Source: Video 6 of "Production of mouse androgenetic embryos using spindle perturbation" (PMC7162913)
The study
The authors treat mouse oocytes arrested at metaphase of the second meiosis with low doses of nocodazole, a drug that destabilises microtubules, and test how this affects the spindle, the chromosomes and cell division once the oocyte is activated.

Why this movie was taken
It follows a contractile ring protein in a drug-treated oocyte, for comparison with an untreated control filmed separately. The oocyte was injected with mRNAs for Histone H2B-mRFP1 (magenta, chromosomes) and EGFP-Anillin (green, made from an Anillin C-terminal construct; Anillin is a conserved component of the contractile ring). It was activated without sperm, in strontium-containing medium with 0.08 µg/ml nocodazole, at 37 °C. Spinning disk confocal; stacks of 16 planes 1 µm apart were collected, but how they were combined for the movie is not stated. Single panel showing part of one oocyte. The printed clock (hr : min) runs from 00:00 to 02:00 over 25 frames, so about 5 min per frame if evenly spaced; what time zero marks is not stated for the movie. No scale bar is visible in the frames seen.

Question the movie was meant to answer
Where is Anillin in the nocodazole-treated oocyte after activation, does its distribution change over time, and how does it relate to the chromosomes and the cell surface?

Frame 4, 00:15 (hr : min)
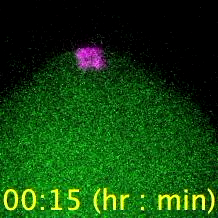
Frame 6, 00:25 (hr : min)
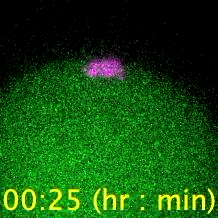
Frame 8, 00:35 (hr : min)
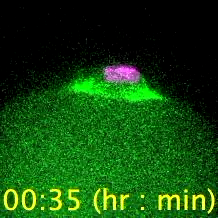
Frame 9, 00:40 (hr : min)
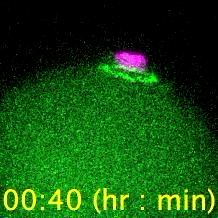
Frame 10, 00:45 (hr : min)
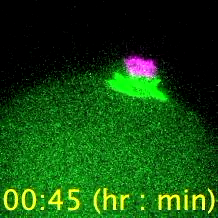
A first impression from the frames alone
Anillin jumps to the cortex within one frame interval as a collar far wider than the chromosomes, with no prior segregation. Seen: EGFP-Anillin is diffuse at 0:30. At 0:35 it is a saturated band more than twice as wide as the H2B mass, with two intense ends. The egg side of the band is sharp and almost straight, while the chromosome side grades into the dome, and EGFP now overlays the H2B mass. Inference: Anillin may first mark a broad zone bounded by the rim of the chromatin-polarised cortex, then clear from the dome into a ring. A threshold-like RhoA switch at mitotic exit would explain the abruptness. This suggests the starting ring size is set by the cortical domain rather than by spindle width.

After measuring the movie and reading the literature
Wide Anillin collar appears around unsegregated egg chromosomes
In one drug-treated mouse egg whose chromosomes never separate, the division-ring protein Anillin goes from diffuse to a bright collar between two frames 5 minutes apart, about two and a half times as wide as the chromosomes; the paper already shows this collar, the one untreated egg filmed switches on just as fast, and what sets the width is untested.

A mouse egg leaving meiosis II normally pulls its chromatids apart and pinches half into a small polar body. Low nocodazole shortens the spindle and the chromatids stay together, yet the egg still pinches and ejects all its chromosomes. The finding is that Anillin appears abruptly as a wide collar.

What cannot be tested comes first. There is one Anillin egg per condition, no cap, RhoA or membrane marker, and no egg with Anillin and PRC1 together. The cause of the collar's width is therefore untested.

The observation holds in 1 of 1 egg. Green is diffuse through 0:30; at 0:35 a saturated band measures 92-95 px against 37 px of H2B. Chromosome signal dips in frame 7, but the far egg edge stays sharp and frame 6 is normal and has no collar, so onset is within 10 min at most and probably 5. The paper's grey panel at 35 min shows the same collar.

The interpretation has three parts. Abruptness: the one untreated egg also goes from no excess to saturation in 5 min, so this is not special to the drug and says nothing about a threshold. Broad zone clearing from the dome: EGFP over the chromosomes stays at 86-105 through frame 14, against the claim. A weak rise there in frames 5-7 may be geometry. Cortical domain sets ring size: in frame 8 collar and dome foot are both about 90-100 px, but in frames 9-15 the collar is narrower (40-65 against 58-81 px, one outlier), and just before onset there was no clear bulge. The collar, about 20 um by inferred scale, exceeds the mean treated spindle of 15.4 um but not the longest ones. PRC1 in a different egg passes my limit at 45 min over 11-19 px, though a weaker signal exists at 40 min. This leans towards the cortex, weakly: about 45%.

The source paper already reports the core: an Anillin ring at the neck, not the equator, without segregation, shrinking. It gives no width or onset in what I read. Chromosome-induced caps protrude without a spindle, and myosin II rings lie in the distal Ran-GTP gradient, with domain size falling when DNA is halved. Against a purely cortical account, cones in stronger nocodazole fail to abscise.

I judge it a real feature already in the paper, with an untested idea about ring size. Filming Anillin with PRC1 and a cap marker in the same egg every 20-30 s would test it.

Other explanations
1. Residual microtubules and PRC1 position or trigger the ring (authors' model, Fig 4). FOR: PRC1 stripes appear; PLK1 inhibition abolishes cortical RhoA in anaphase II; in 1 uM nocodazole cones form but abscission fails (PMC2746308); spindle length range overlaps the collar. AGAINST: detected PRC1 is narrower and later, but in a different, noisier egg. About 35%.
2. Width is passive: contraction gathers the ring at the shoulder of the dome, or the ring had moved before frame 8. FOR: collar falls 95 to 59 px in one frame while the dome foot falls only from about 92 to 81. As sole account about 20%; compatible with the others.
3. Abruptness special to the drug-treated egg. AGAINST: the 1 control egg does the same. Rejected as a peculiarity; a rise over 1-4 min cannot be excluded in either.
4. Artefact of focus, splice or gain. FOR: H2B dip in frame 7 and lowest H2B sharpness there (6.3). AGAINST: far-edge sharpness unchanged, frame 6 normal and without collar, cytoplasm falls (128 to 116) as the collar appears, Fig 3h shows the same collar. Under 3% for existence of the collar; about 15% that onset is really one frame earlier; likely for later brightness swings.

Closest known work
Nearest: PMC7162913 (source, opened, passages and figures): the same ring at the neck around unsegregated chromosomes, shrinking. Left as new: only the measured width and 5-min onset in one egg, plus an untested cause.
PMC3179692 (opened, passages): chromosome-induced actin cap and myosin ring; cap protrusion persists in nocodazole. My search for anillin returned no passage.
PMC8448345 (opened, passages): anillin, ECT2 and RhoA at cortex facing the central spindle in anaphase II; distal myosin II ring in the Ran-GTP gradient; halving DNA reduces domain size. Differs: ring tied to the central spindle, chromatids segregated.
PMC2746308 (opened, passages): cones over unsegregated chromosomes in 1 uM nocodazole without abscission; higher dose, other outcome.
PMC3690527 (opened, passages): Ran-dependent Cdc42-GTP cap over chromosome clusters in nocodazole, metaphase II; a cap, not a ring.
PMC7571700 (opened, passages): C. elegans klp-18 oocytes form a ring and extrude chromosomes without bipolarity or segregation; other species.

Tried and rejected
Repeated frames: none. Focus as cause of onset: H2B does dip in frame 7, but far-edge sharpness does not and frame 6 is normal. Faint collar in frames 1-7: none found; the same window finds it in frame 8. Dome clearing as the ring forms: not found. Early rise over the chromosomes in frames 5-7: seen but confounded by the flattening outline; unresolved. Collar tracking the dome foot over time: fails after frame 8. Whole-image thresholds for ring size: fragmented, replaced. Brightness swings as pulses: rejected because of clipping and unknown projection. Video 2 for an early bulge: the bright-field egg shows no obvious early dome by eye and extrudes at about 50 min; another egg, not measured.

